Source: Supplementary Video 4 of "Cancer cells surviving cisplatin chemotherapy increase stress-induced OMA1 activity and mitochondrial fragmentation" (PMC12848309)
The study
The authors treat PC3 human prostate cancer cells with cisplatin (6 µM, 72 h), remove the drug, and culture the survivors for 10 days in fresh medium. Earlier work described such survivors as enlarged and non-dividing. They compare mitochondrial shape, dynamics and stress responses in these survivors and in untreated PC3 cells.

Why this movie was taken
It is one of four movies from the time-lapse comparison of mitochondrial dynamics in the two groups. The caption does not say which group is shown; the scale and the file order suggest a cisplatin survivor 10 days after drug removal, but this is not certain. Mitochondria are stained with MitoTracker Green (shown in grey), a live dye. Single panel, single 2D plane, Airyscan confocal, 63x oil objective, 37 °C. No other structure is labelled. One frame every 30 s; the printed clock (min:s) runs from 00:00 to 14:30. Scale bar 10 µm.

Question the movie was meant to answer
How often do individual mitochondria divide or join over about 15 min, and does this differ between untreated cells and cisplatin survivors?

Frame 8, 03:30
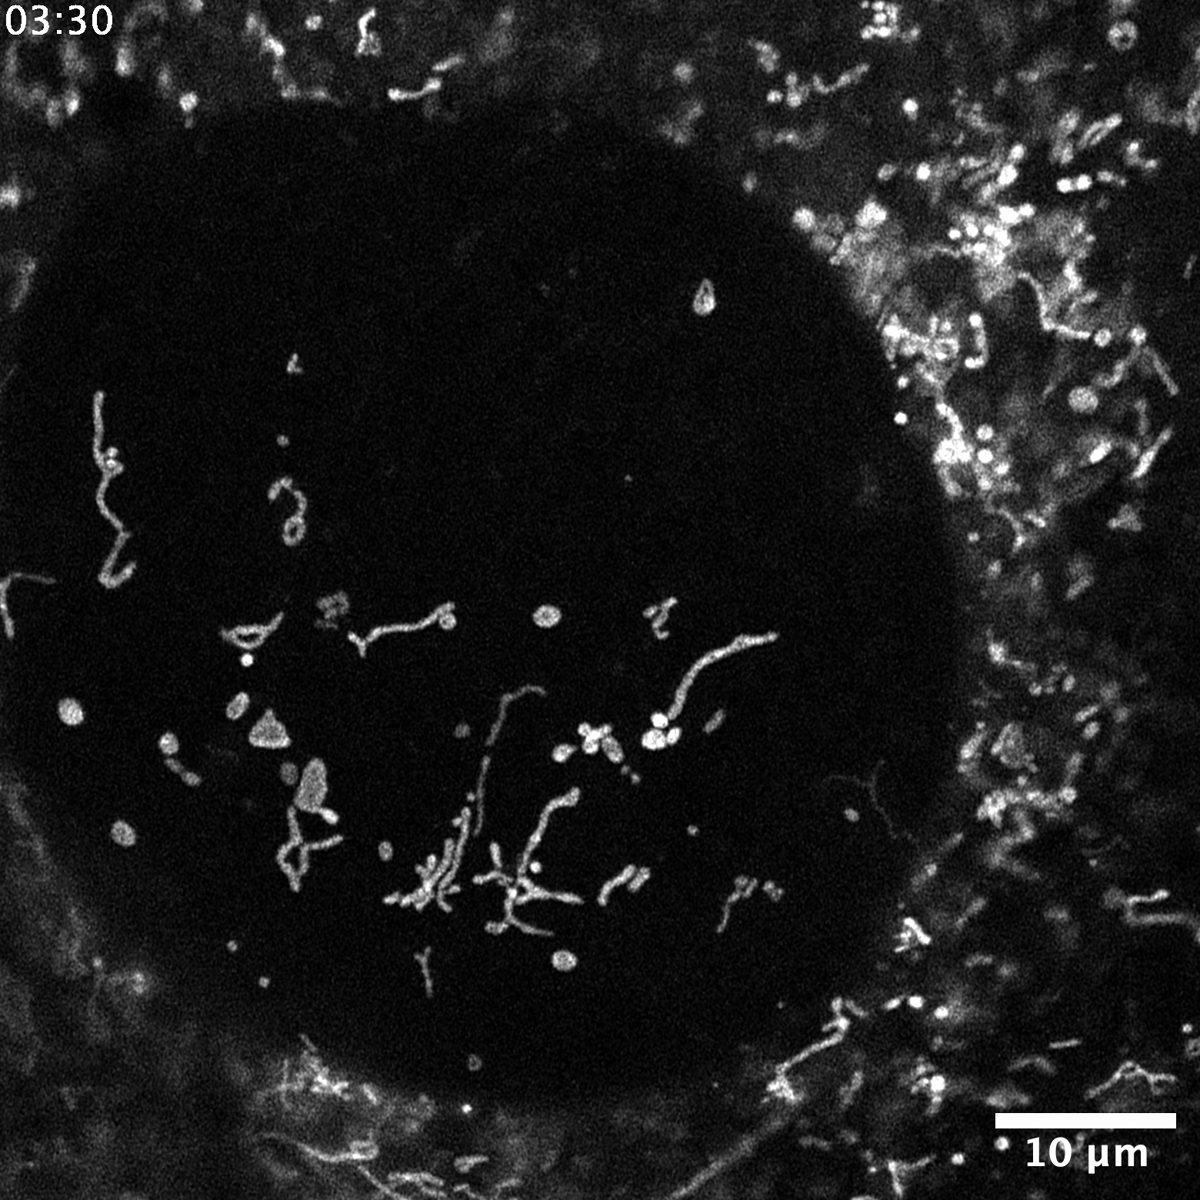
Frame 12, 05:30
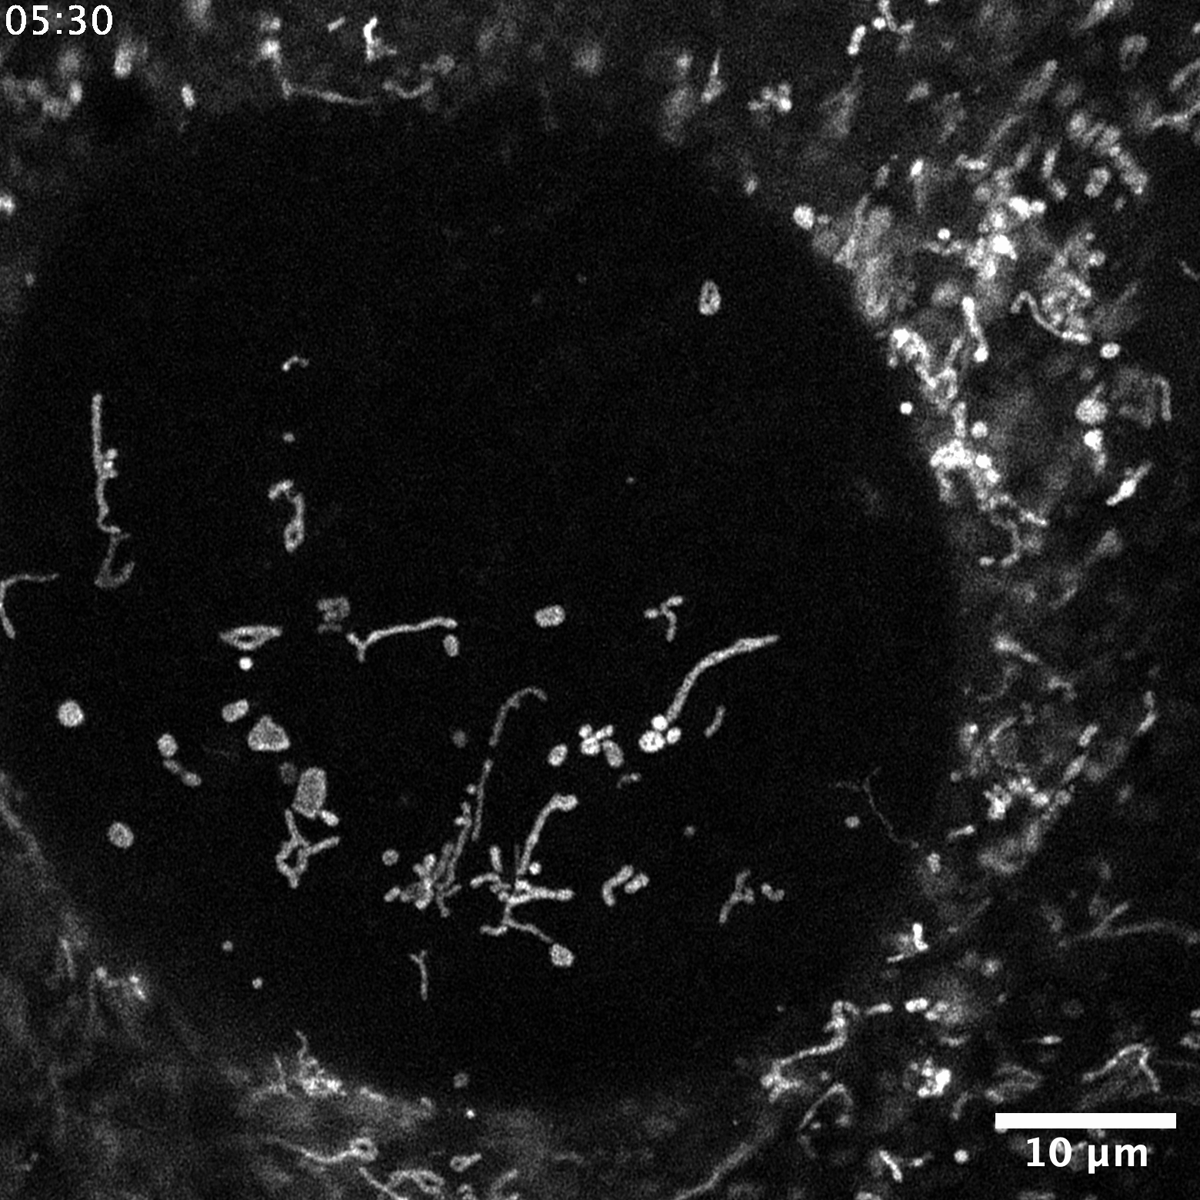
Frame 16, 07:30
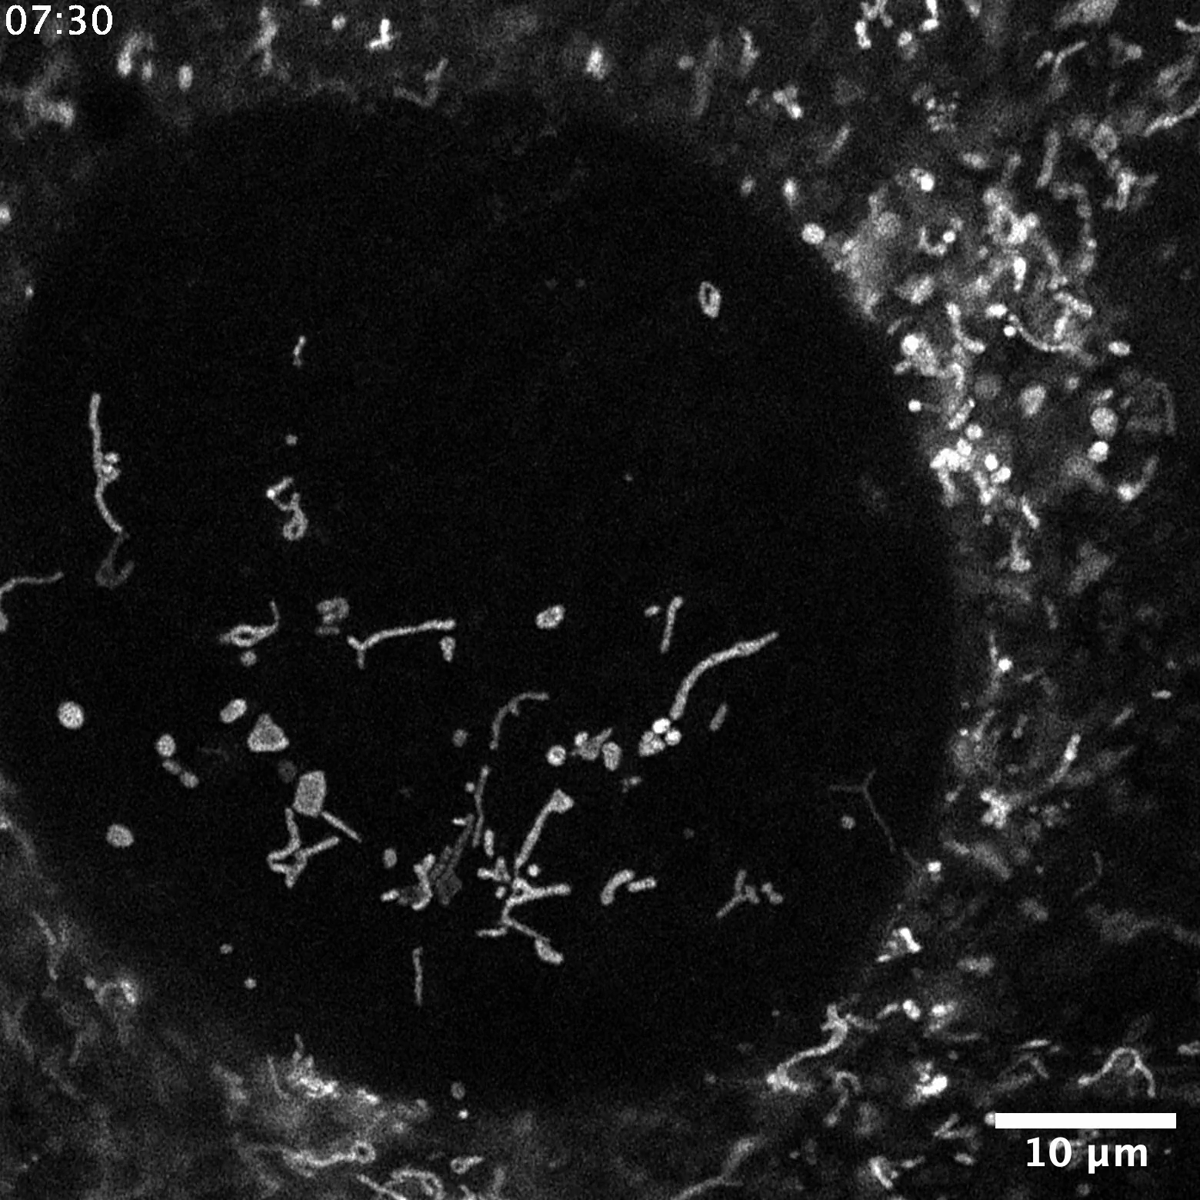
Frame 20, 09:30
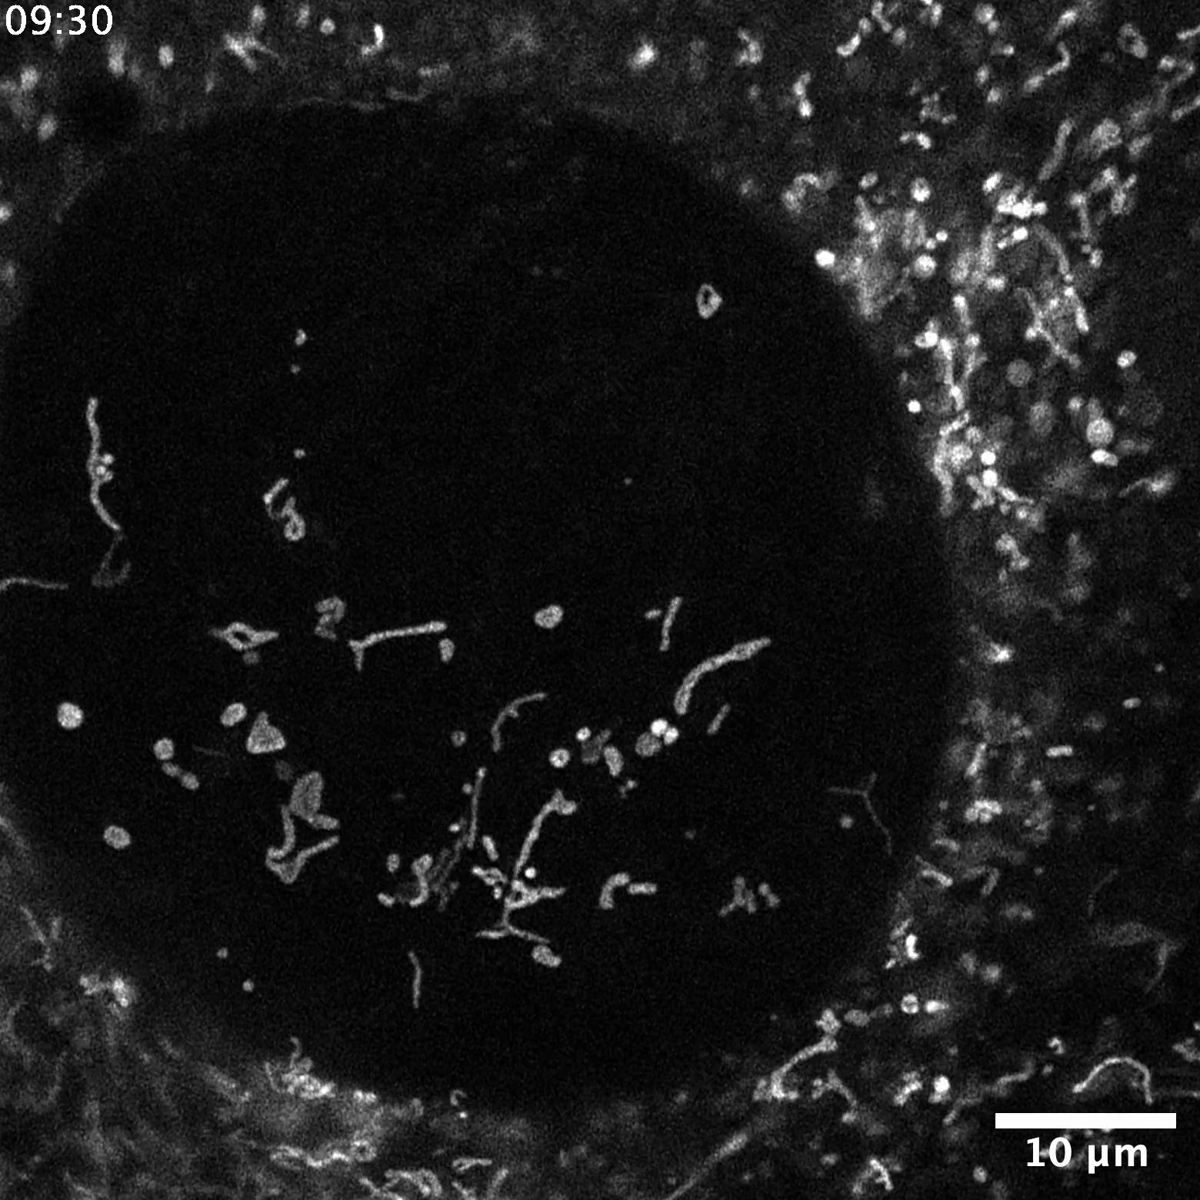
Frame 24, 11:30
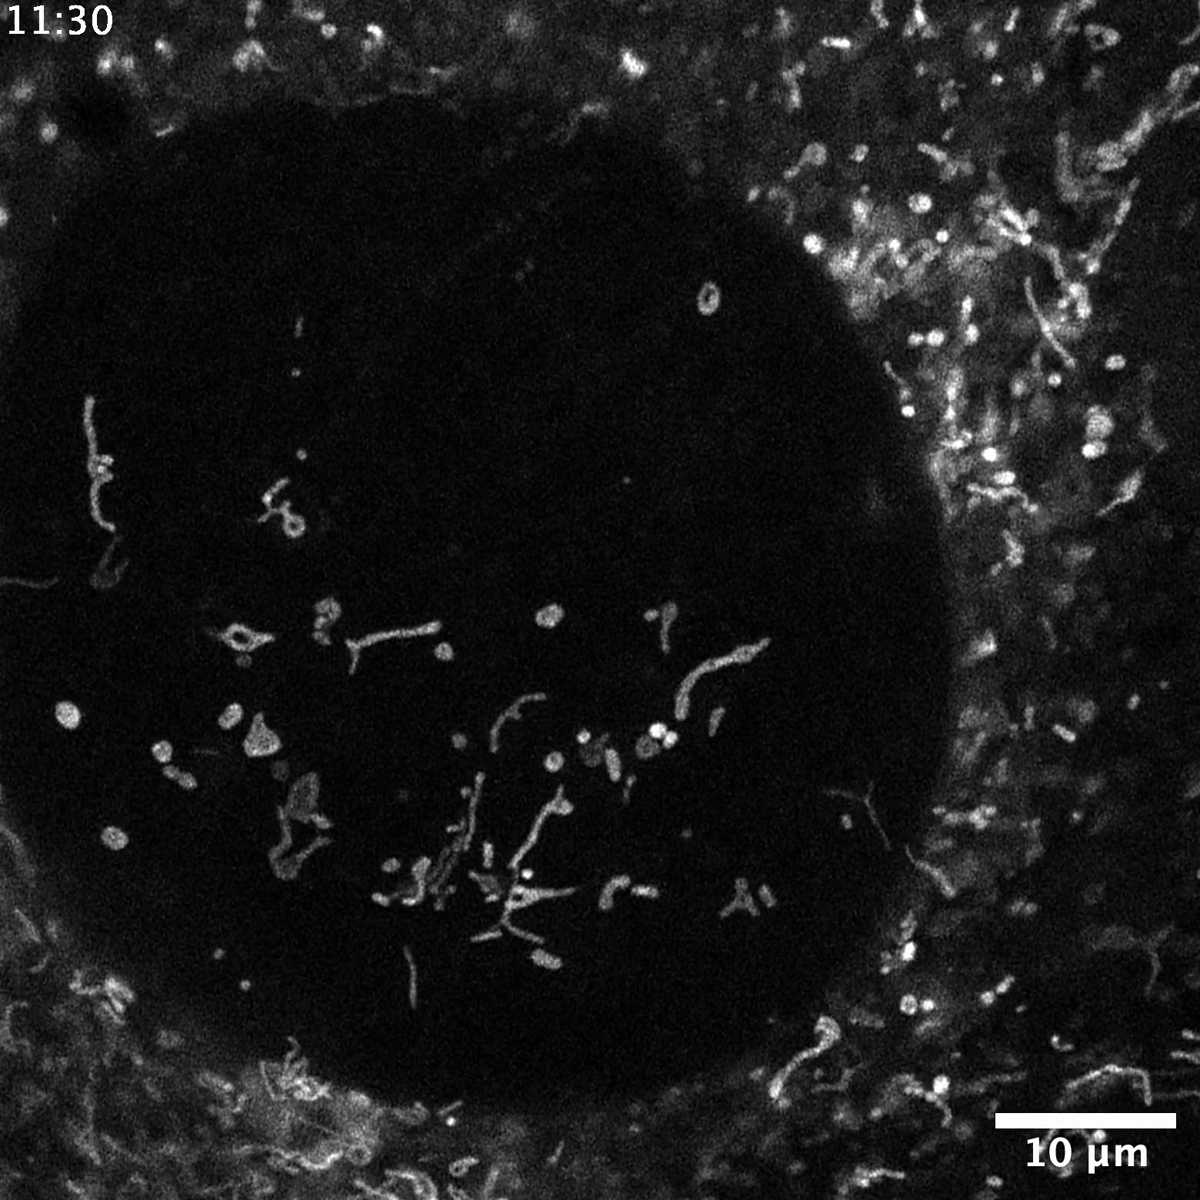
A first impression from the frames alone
One segment of an apparently continuous mitochondrion loses its dye with a sharp border. The hook fades from about 03:30 and ends at roughly a quarter to a third of its starting signal relative to stable neighbours, while the tubule it seems to continue stays much brighter. This suggests a matrix barrier that existed before any visible gap, with one compartment failing alone. It could be a matrix division that precedes outer-membrane scission, or two mitochondria lying end to end. Dilution by swelling or tilt could contribute.

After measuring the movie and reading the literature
One of two touching mitochondria loses its dye
In one large cell, probably a drug survivor, a hook-shaped mitochondrion abruptly lost about three quarters of its green dye while the mitochondrion touching its end kept most of it, and five other tracked organelles or groups in the same cell also faded later, from causes this movie cannot test.

First, what could not be tested. The movie has one dye, one plane and no light-dose control, so neither the cause of the dye loss nor the membrane arrangement at the border can be shown. The sharp-border event is one pair of organelles in one cell, in one of four movies.

The event itself is real but mislabelled. The upper hook near the centre of the nuclear area is dim from the start, lies beyond a gap and never fades. The hook that fades is at the lower end of the upper-left tubule. Its total signal falls to 25%, against 74% for the tubule touching it. The main loss starts near 3.5 min and is exponential, with a time constant of 1.9 min. Area does not grow and the outline stays visible, which argues against bleaching and dilution and makes focus unlikely.

The first reader suggested a barrier that existed before any visible gap. The pixels speak against that: a dark notch, at 18-27% of the dimmer side, is already there in frames 1-2. Two mitochondria lying end to end, which the reader gave as an alternative, is the simplest reading. Some measurements are less tidy. The notch fills to 86-92% at frames 8-9, exactly as the fade starts; the tip may dim before the shank; and only 5 of 10 later sampled frames show a clear notch. Brief touching or fusion, or an internal partition under a shared outer membrane, therefore remains possible.

The hook is not unique in this cell. Six of 17 usable tracked patches fade strongly, the other five from fitted onsets of 4.3 to 8.9 min. These patches were chosen by eye and some contain several organelles. The bundle and loop widen as they dim, the plate does not, and cluster A fades slowly. Light damage added to existing stress is plausible from the timing, but dim objects exist at frame 1, one patch declines gradually from the beginning, and other organelles under the same scan stay stable. The three other movies gave no clear example, but their crowding means absence is not shown.

The source paper uses these movies for fission and fusion rates; Fig. 4 and the passages read do not mention dye loss. The nearest opened work shows single mitochondria depolarising, fully or partly, under phototoxic light with the same dye and instrument type (PMC6856616). There MitoTracker Green persisted; here it leaves over minutes. That difference is what remains new, and it is unexplained. A second opened paper shows that touching mitochondria can keep separate matrices (PMC3981180).

The modest practical point is that dimming during imaging could make mitochondria appear to break, so fission counts should allow for it.

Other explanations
1. One mitochondrion with a matrix partition formed before outer-membrane separation (finder's main idea), ~10%. For: ends stay together; notch nearly filled at frames 8-9. Against: notch 0.18-0.27 in frames 1-2. Not testable without an outer-membrane label.
2. Touching or brief fusion at frames 3-9, then fission with failure of the hook, ~13%. For: notch fills at onset; lower profile values near the junction at frame 9. Against: filling is near the resolution limit; the tubule as a whole shows no matching loss.
3. Hook leaves the focal plane, ~5%. Against: outline and side branch remain visible, the loss reaches a stable plateau, the touching tubule does not change. No z-stack, so not fully excluded.
4. Dilution by swelling, <3% for the hook: integral and area both fall.
5. Ordinary bleaching, <2%: abrupt onset; 25% against 74% under the same scan. Bleaching does vary between objects, but none of the references shows an abrupt onset like this.
6. Display scaling or splice, <1%.
(1 and 2 are alternatives to two permanently separate organelles.)

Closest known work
Nearest, opened: PMC6856616. LSM 880 Airyscan with MitoTracker Green and TMRE; single mitochondria flicker or depolarise after a phototoxic pulse, sometimes partly, with other parts still polarised. Same: unit-wise failure with the same dye and instrument type. Differs, and left as new: there TMRE goes in seconds and Green persists; here Green itself is lost over minutes, in one PC3 cell that is probably a cisplatin survivor. Whether that has the same cause is untested.
Opened: PMC3981180. Contiguous mitochondria can be electrically coupled without sharing matrix GFP; matrix areas about 3-fold smaller than flash areas. Same: organelles that look continuous may be separate matrices. Differs: reversible and coupled, whereas here the neighbour is spared.
Abstract only: PMC5472732 (inner-compartment constriction before division); PMC3950152 (all-or-nothing depolarisation in liver); PMC8161535 (mitochondria vulnerable to imaging light).

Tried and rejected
Literal reading at the upper hook: rejected, no fade. Swelling dilution, bleaching and display change: rejected on integral, area and the touching tubule; focus change thought unlikely. Of 22 tracked patches, ring290, oval230, smallhook_top, s655 and faint_hook were dropped for intruding neighbours or poor fits. Round540 ends at 0.49 but fits as a slow decline (tau 13), tri and star decline modestly (0.75, 0.87); none counted as abrupt. A check overlay shows mostly movement. Corrected from my first draft: 'notch in most later frames' is 5 of 10 sampled; 'synchronous along the hook' is weakened by the tip; 'no event before 3.4 min' ignored the gradual decline of tri; the light claim was lowered.

